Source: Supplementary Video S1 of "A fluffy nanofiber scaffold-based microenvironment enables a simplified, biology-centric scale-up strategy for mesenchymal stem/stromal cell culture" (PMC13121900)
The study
The authors grow human adipose-derived mesenchymal stem/stromal cells in suspension with fibrillated chitosan nanofibers and vitronectin-coated chitin nanofibers as scaffolds.

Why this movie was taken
It compares scaffold mixtures in static (unstirred) culture. Six panels, labelled top row: Cell only, Chitosan only, Chitosan/Chitin (80:20); bottom row: Chitosan/Chitin (50:50), (20:80), Chitin only. Images are greyscale and appear to be transmitted light, with no fluorescent marker. In the matching static experiment, 1.5 × 10^4 cells/mL were seeded in low-attachment 24-well plates with 0.05% (w/v) total scaffold, or none, at 37 °C, with periodic medium changes, for 168 h; that the movie used exactly these conditions is likely but not stated. A clock in hours is printed in each panel; it reads 0.0 h in the first frame and also in the last usable frame, so the movie may loop. Frame interval is not stated. Scale bars 500 µm.

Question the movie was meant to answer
How do the cells and scaffold material behave and arrange themselves over time, and does this depend on the chitosan/chitin ratio?

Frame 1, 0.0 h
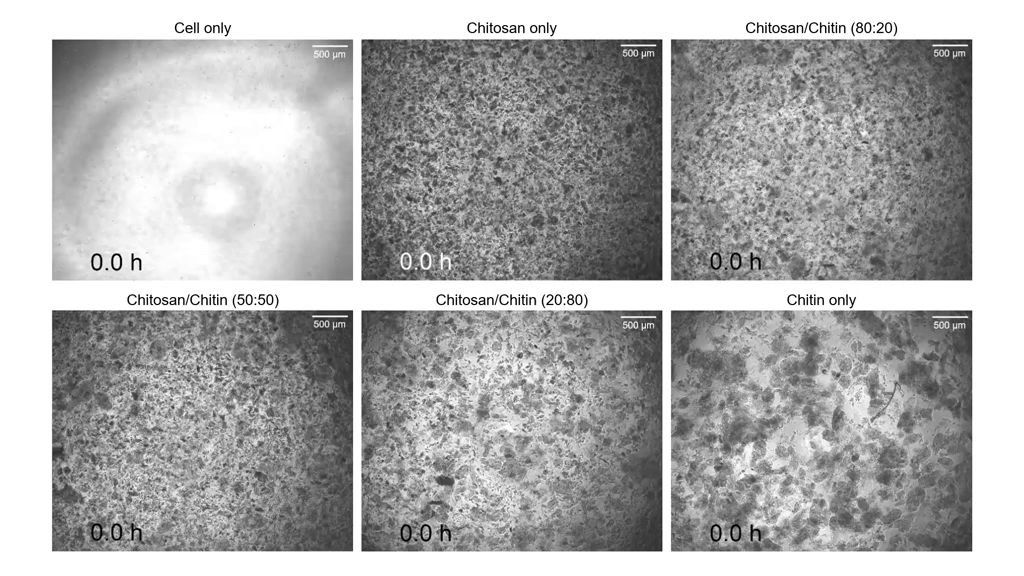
Adipose-derived mesenchymal stromal cells need a surface to grip: integrins bind matrix, link it to actin, and support spreading, survival and division. The low-attachment well probably used here denies them the plastic, leaving only neighbouring cells or the suspended fibres. Vitronectin on the chitin carries the RGD motif that integrins such as αvβ3 and αvβ5 recognise. Chitosan offers no such ligand, but its partly protonated amines can hold negatively charged cell surfaces and adsorb serum proteins. Once anchored, stromal cells typically pull with actomyosin, so they could draw loose fibres and one another into clumps. The six wells, five with scaffold and one without, test whether that depends on how much adhesive chitin is present.

At 0.0 h the system looks unorganised. Without scaffold, the cells are probably the sparse, tiny separate specks, with no aggregates yet; the broad rings there are optical, and glare hides any cells in a wide patch above the central one. Chitosan alone lies as a fine, nearly continuous carpet of fragments, and as the chitin share rises the material becomes coarser, until chitin alone forms separate flocs, many 100–300 µm wide, with open gaps. Because this difference exists at the start, it probably reflects how the fibres disperse and settle, not cell work. Cells cannot be told from fibres in the scaffold wells, so attachment cannot be judged yet.

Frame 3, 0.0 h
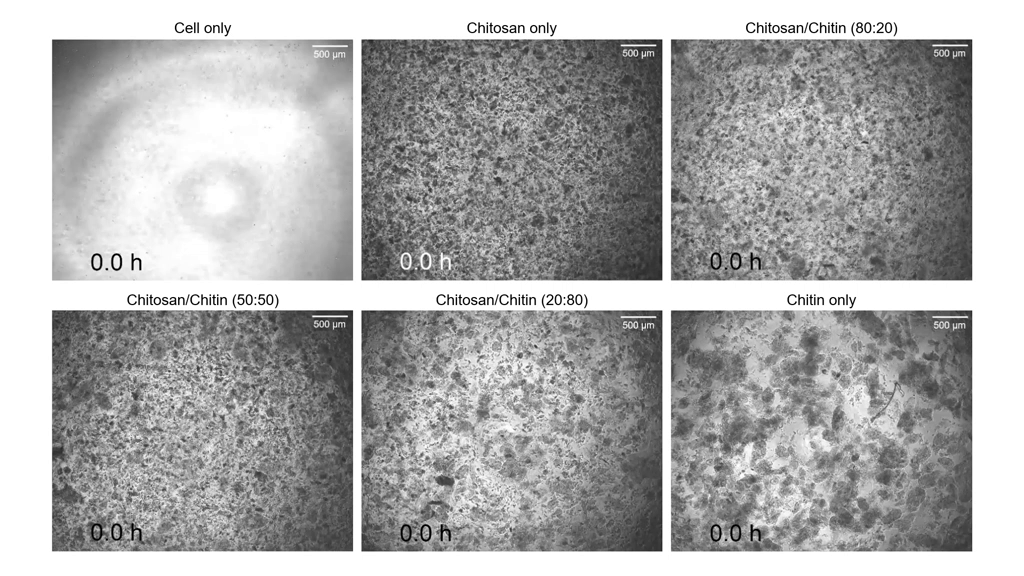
The cells and fibres have not visibly rearranged, and the clock still reads 0.0 h, so this is the same starting state and not evidence that the cells are inactive. The chitin flocs keep their outlines, neighbours and the gaps between them, and the finer chitosan-rich carpets hold the same pattern. In the cell-only well the stromal cells, if the specks are indeed cells, remain scattered with no clusters.

With no recorded time elapsed, nothing can yet be said about integrin binding to vitronectin, spreading or contraction, or about any effect of the chitosan/chitin ratio on them. The frames serve as the baseline: if cells later pull on the fibres, flocs should move toward one another and the gaps between them should change shape, whereas passive settling would probably bring material down without drawing neighbours together.

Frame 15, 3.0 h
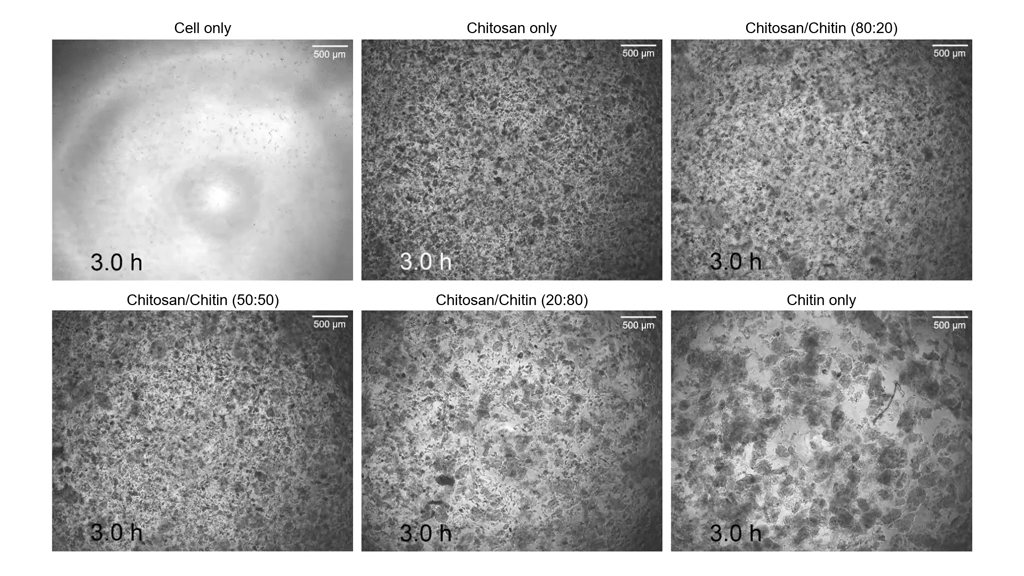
Without a scaffold, the stromal cells are still scattered as single specks or touching pairs, with little sign yet that they are gathering. By 1.0 h many specks show in a loose patch above the central optical ring, and by 3.0 h the patch is clearer. That patch lies where glare hid nearly everything at 0.0 h, and the specks emerge as the background dims, so they were probably there already and the rise reports neither crowding nor division. A few slightly larger specks by 3.0 h could be cells that have met while settling. Gravity and weak convection would bring them together without any crawling, and cadherin contacts could then hold those that touch, but the specks are too small to show bonding.

In the scaffold wells, the chitosan-rich carpets keep their pattern and the chitin flocs keep essentially the same neighbours and gaps. Any early attachment through vitronectin or chitosan's charge has therefore not yet produced visible large-scale contraction at any ratio. In other cultures, stromal cells attach within hours, but remodelling loose matrix usually takes longer.

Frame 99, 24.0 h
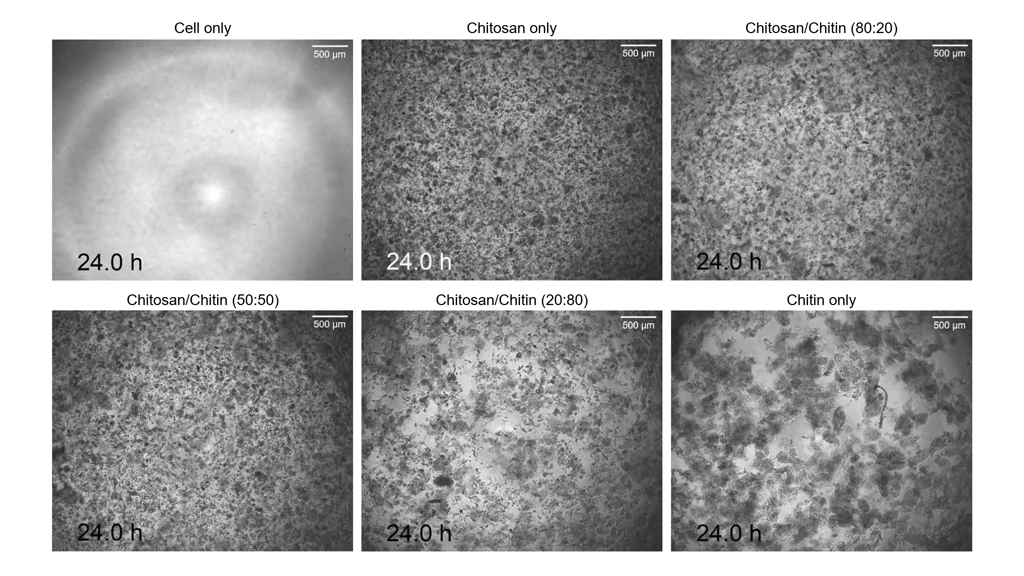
The stromal cells have probably begun pulling the chitin-rich scaffold together, with integrins gripping vitronectin and actomyosin supplying the force. In chitin alone, neighbouring flocs merge into denser clumps and the gaps between them widen progressively to 24 h. One long fibre swings upright between 4.0 and 4.5 h, then curls slowly into a hook beside a floc by about 12 h and holds that shape; the quick swing could be flow or settling, but the slow curl fits local pulling. The 20:80 mixture also draws into islands with clear spaces, whereas the 50:50, 80:20 and chitosan-only carpets barely change.

This fits the contraction predicted earlier and a dependence on chitin share. In a companion movie of the same study with labelled live cells, cells on chitin spread into networks over the flocs by 15–24 h, while cells among chitosan stay round and mostly separate. Coarse flocs may still move more freely than a continuous carpet, and without a cell-free scaffold well, passive flocculation or drift cannot be excluded.

Without scaffold, the specks become fewer from about 6 h, with some touching in small groups, and nearly all have gone by 24 h. The cells may have clustered, drifted away or left focus; this does not show that they died.

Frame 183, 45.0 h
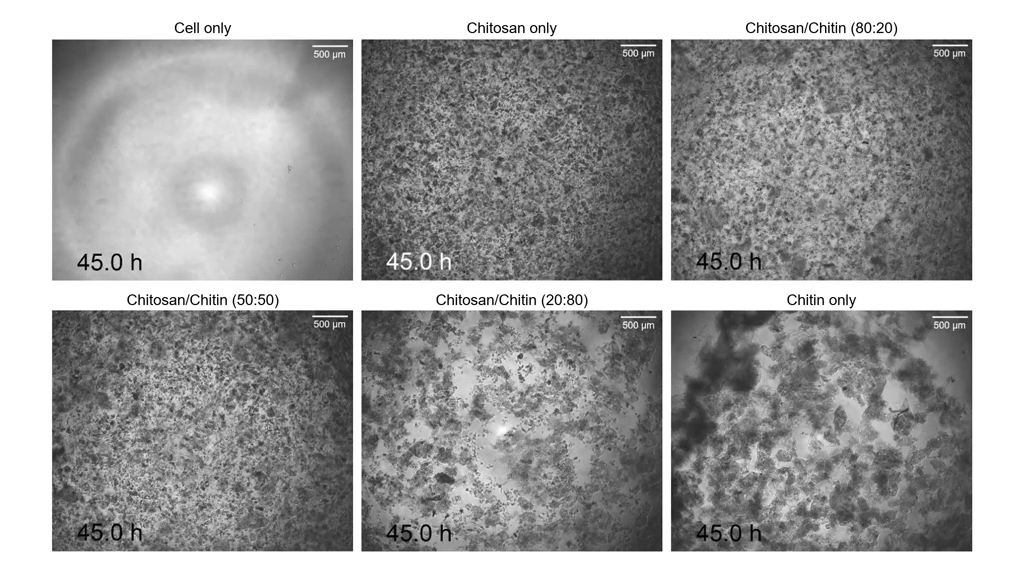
The stromal cells in chitin alone have probably linked enough flocs for their pull to act across the whole scaffold, not just between neighbours. From about 27–30 h a dense, thick margin enters from one side and advances steadily inward, leaving cleared well floor behind it by 45 h. Some interior gaps near it narrow, suggesting that a connected mat is being gathered or folded inward; its dark, blurred look fits material piled above the focal plane. The hooked fibre holds its shape until 39.5 h, but by 40.0 h its upper end has come away from the floc beside it and it has folded sharply, compacting further by 45 h. So sudden a change looks more like release of a bent or tethered fibre than steady hauling. It fits stored tension from cell pulling, but a weak current or a tilt of the mat could also have freed it.

The 20:80 islands consolidate modestly without a comparable inward-moving margin. The 50:50 carpet shows only small local shifts, and 80:20 and chitosan alone stay nearly still, strengthening the link to chitin share. Without scaffold, a few tiny specks appear, possibly small cell clusters.

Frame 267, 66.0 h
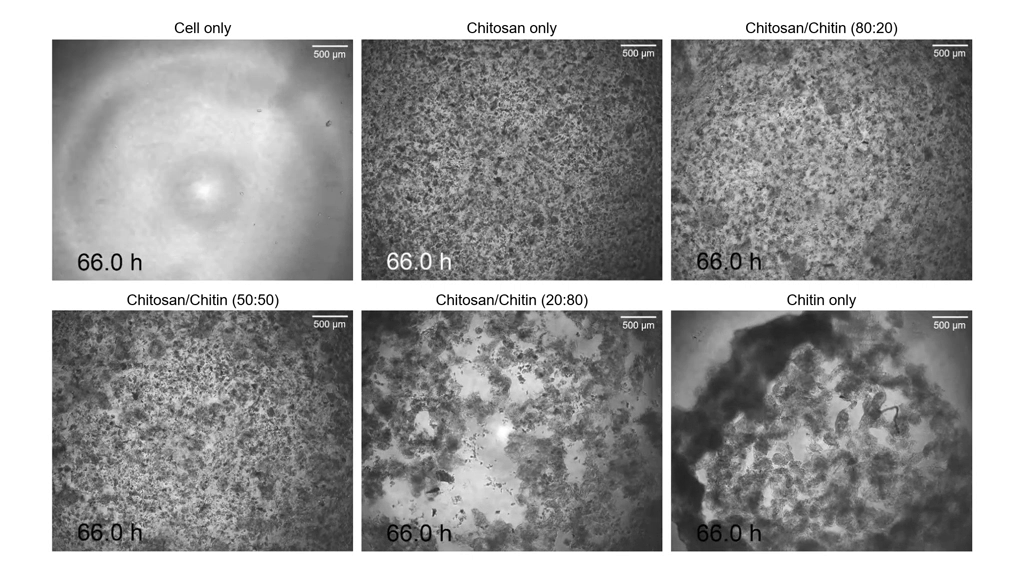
The stromal cells in chitin alone have probably turned the loose flocs into one contracting sheet, whose free edge retracts and may roll up. Its patchy margin becomes a thick, continuous rim with a smoother outer edge, moving steadily inward and widening the bare floor behind it. By 66 h the opposite upper edge has also cleared. Inward retraction from more than one side favours actomyosin tension over drift in one direction. The interior keeps most of its gaps, probably because pull is balanced there and unopposed at the edge. The folded fibre reopens and again spans the gap between two flocs, which could mean it is being drawn out or only tilting back.

In 20:80, islands thicken and clearings merge, leaving small specks behind: local gathering, not yet a single mat. In 50:50, the carpet begins to draw into faint, coarser patches with small clearings beside them, so cells there are probably starting to collect fibres too. The 80:20 carpet coarsens only slightly and chitosan alone does not. Without scaffold, a larger dark body, about 70 µm across, enters near the edge, possibly a drifting cell aggregate.

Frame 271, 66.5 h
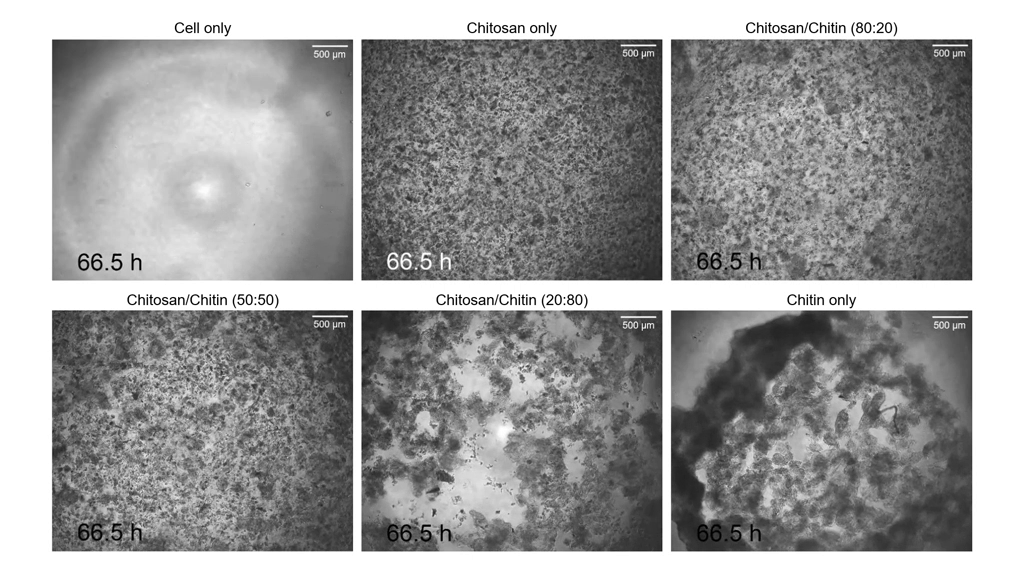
The scaffold wells show no clear rearrangement in this half hour. In chitin alone, the thick rim, interior gaps and hooked fibre hold their places, and the 20:80 islands and the small specks in their clearings also stay put. Retraction that took many hours should be barely visible over 30 minutes, so this fits slow, sustained tension without a sudden release or a mat floating freely. It does not show that the cells have stopped pulling.

The moving objects are in the well without scaffold: the dark body near the edge shifts by about 140 µm, and two smaller bodies move about 120–150 µm in much the same direction, while the shading of the well stays fixed. That is 4–5 µm per minute, whereas stromal cells crawling on fibronectin or glass manage about 0.3–0.7 (PMC4198140). Parallel motion at this speed points to bodies carried by a shared gentle current. If they are cell clusters, they are therefore probably unattached, which fits cells lacking an anchoring surface.

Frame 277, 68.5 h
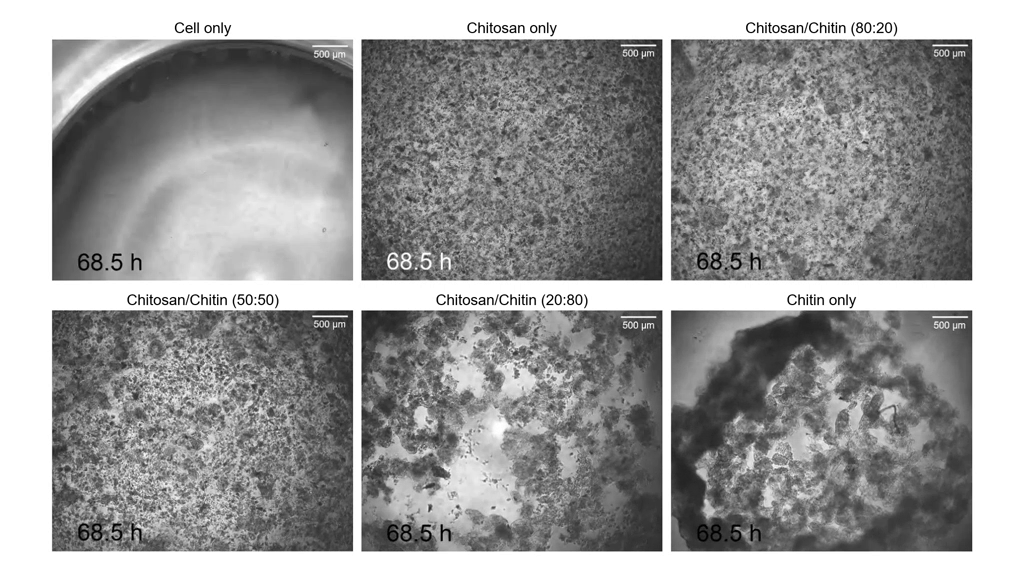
The stromal cells in chitin alone are probably holding the scaffold under slow tension. The thick rim, interior gaps and hooked fibre keep their arrangement, with at most slight edge movement. The 20:80 islands keep their places relative to one another, although their whole view shifts by roughly 90 µm. The carpets with 50% or more chitosan show no visible step. Two more hours without a jump fit gradual contraction, but stillness alone cannot separate tension from rest.

Without scaffold, the apparent upheaval is not a cell response: the view drops out at 67.5 h and returns displaced by about 1.4 mm toward the well wall, probably because the plate was handled. The larger dark body would now lie outside the field, so its disappearance says nothing about its fate. Two small bodies, apparently the same ones as before, are still in view. Once the field movement is subtracted, both have travelled a further 0.6 mm or so toward the wall, about 5 µm per minute and in much the same direction. The current seen at 66.5 h therefore probably persists, and could carry unanchored cell clusters out to the wall.

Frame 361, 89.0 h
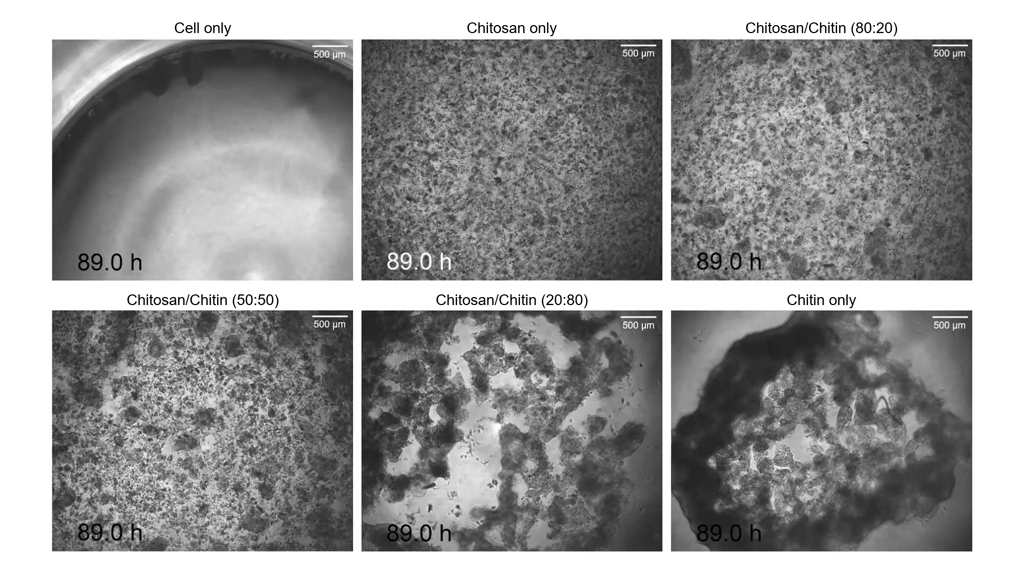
The stromal cells now appear to be gathering scaffold at a lower chitin share, later and more weakly than in chitin alone. In 50:50, the faint patches already forming by 66 h sharpen gradually into compact rounded clumps of roughly 150–300 µm, with clear floor opening beside some; 80:20 shows a few, and chitosan alone barely changes. Vitronectin sites may be sparser at these ratios, so cells would take longer to link enough fibres, and growing cell number could help, though division is not visible.

In 20:80, islands join into thick, smooth lobes and withdraw from one side from about 72 h, leaving loose specks on bare floor. In chitin alone, the dark rim thickens and more of the outer edge clears, while many interior gaps shrink, fitting continued inward tension.

Without scaffold, dark bodies shift along the well wall and two bulge inward by roughly 0.2–0.3 mm. They may be cell aggregates collected there by the drift seen earlier, or debris.

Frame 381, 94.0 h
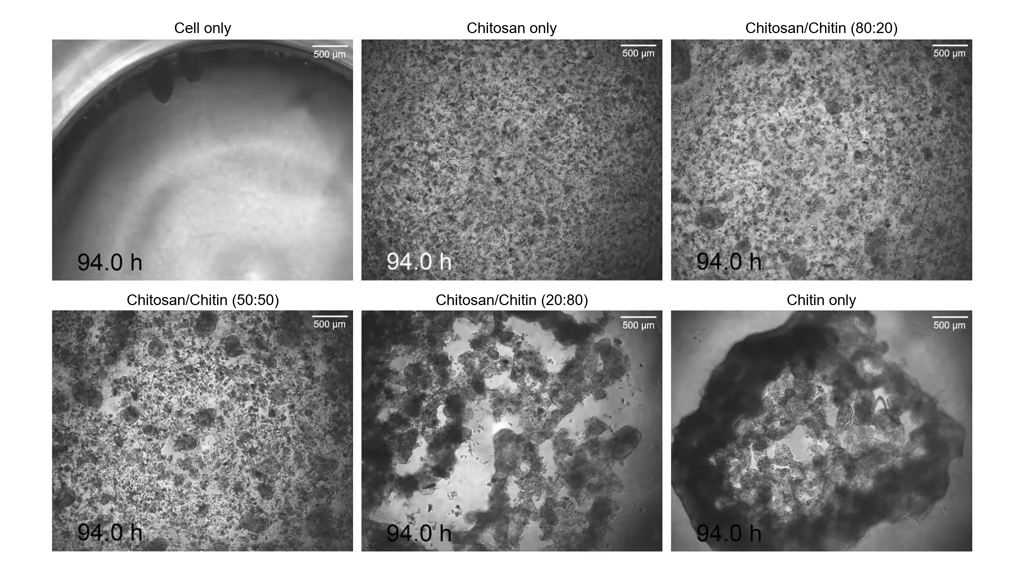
The stromal cells in chitin alone are probably still tightening the scaffold. The right-hand corner of the thick rim draws in by roughly 100 µm, the opposite margin also retreats slightly, and the enclosed network packs more closely. Opposite edges moving inward fit a shared internal tension better than drift. The hooked fibre looks shorter, but tilting or burial could explain that.

In 20:80, the masses on either side of the central channel edge closer while floor clears along the lower left and around the right-hand lobes. Adhesion and traction are therefore probably rounding material into thicker bodies, though holes still interrupt it and it has not closed into one compact mat like chitin alone.

The 50:50 clumps persist, with slight thinning of the carpet near some of them, while 80:20 and chitosan alone barely change. The delayed response thus remains local. Without scaffold, a dark body protrudes further from the well wall; whether it is a cell aggregate is unclear.

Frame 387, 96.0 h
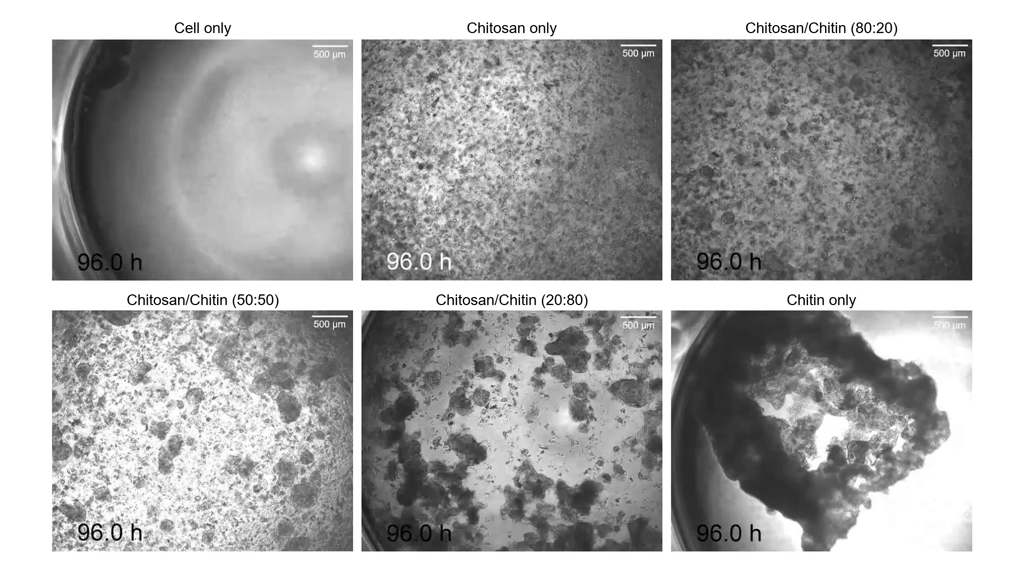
The scaffold network has probably just been disturbed by handling, most likely a medium change: every well shifts abruptly between 94.0 and 95.0 h, then stays nearly still. This is not a cell response, but it tests how well the cells and fibres hold together.

In chitin alone, the mat survives as one piece. It lies nearer the well wall, apparently turned, with its thick rim intact but its outline more ragged and interior gaps wider. It was therefore at most weakly anchored to the floor, so its tension was probably balanced internally, by cells pulling through shared fibres.

In 20:80, separate clumps and many loose specks replace the connected masses, although another region may be in view. The bridges between lobes were probably weak. The 50:50 clumps remain discrete, 80:20 shows a few, and chitosan alone stays a fine carpet. Without scaffold, a knot of dark lobes at least 0.5 mm across now lies against the wall. It may be cell aggregates crowded together, but field movement prevents matching it to the bodies seen before.

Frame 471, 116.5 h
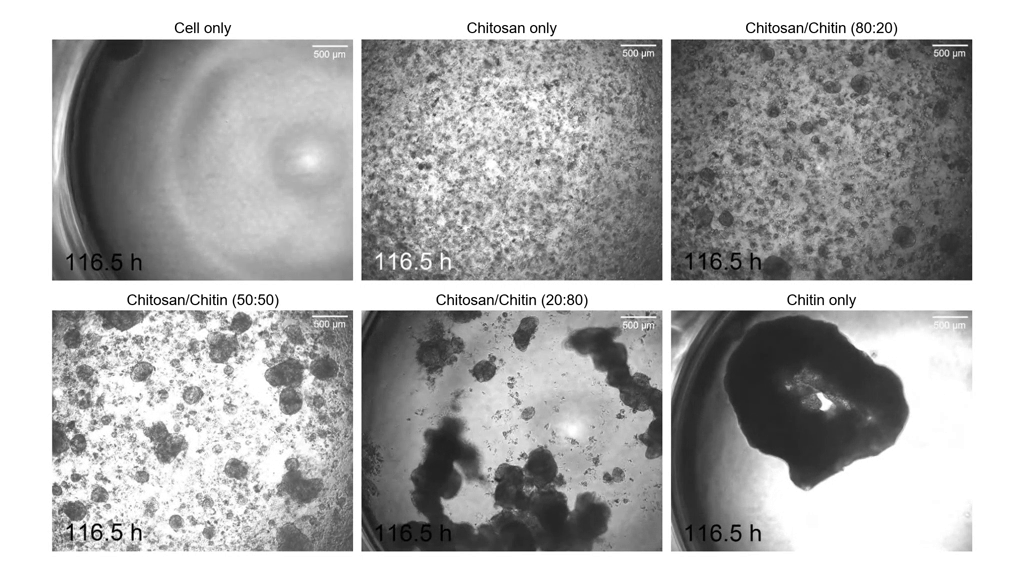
The stromal cells in chitin alone are probably compacting the freed mat into a single solid body. Over about 20 h it narrows from roughly 3.5 to 2.6 mm, its ragged outline is drawn smooth, and the network inside darkens as the open central hole closes from about 0.9 mm to 0.2 mm. Change is fastest until about 106.5 h, then slows. Outer and inner edges moving into the material fit actomyosin tension through shared fibres. Cell-covered edges may also pull like a surface under tension, and the slowing may reflect resistance from packed fibres.

In 20:80, neighbouring clumps re-link into chains by 106.5 h, then thicken into lobes. The left chain blurs and shifts from 113 h, probably lifting from the floor. The breakup at 96.0 h was therefore at least partly reversible.

In 50:50, clumps become rounder and denser as the carpet between them thins. More rounded clumps now stand out in 80:20, extending its delayed response. Chitosan alone barely changes. Without scaffold, a smooth, round body about 0.25 mm across enters by 97.5 h and, from about 99 to 102 h, crosses the field at up to about 14 µm per minute. It is probably a cell aggregate carried by fluid, since nothing anchors it.

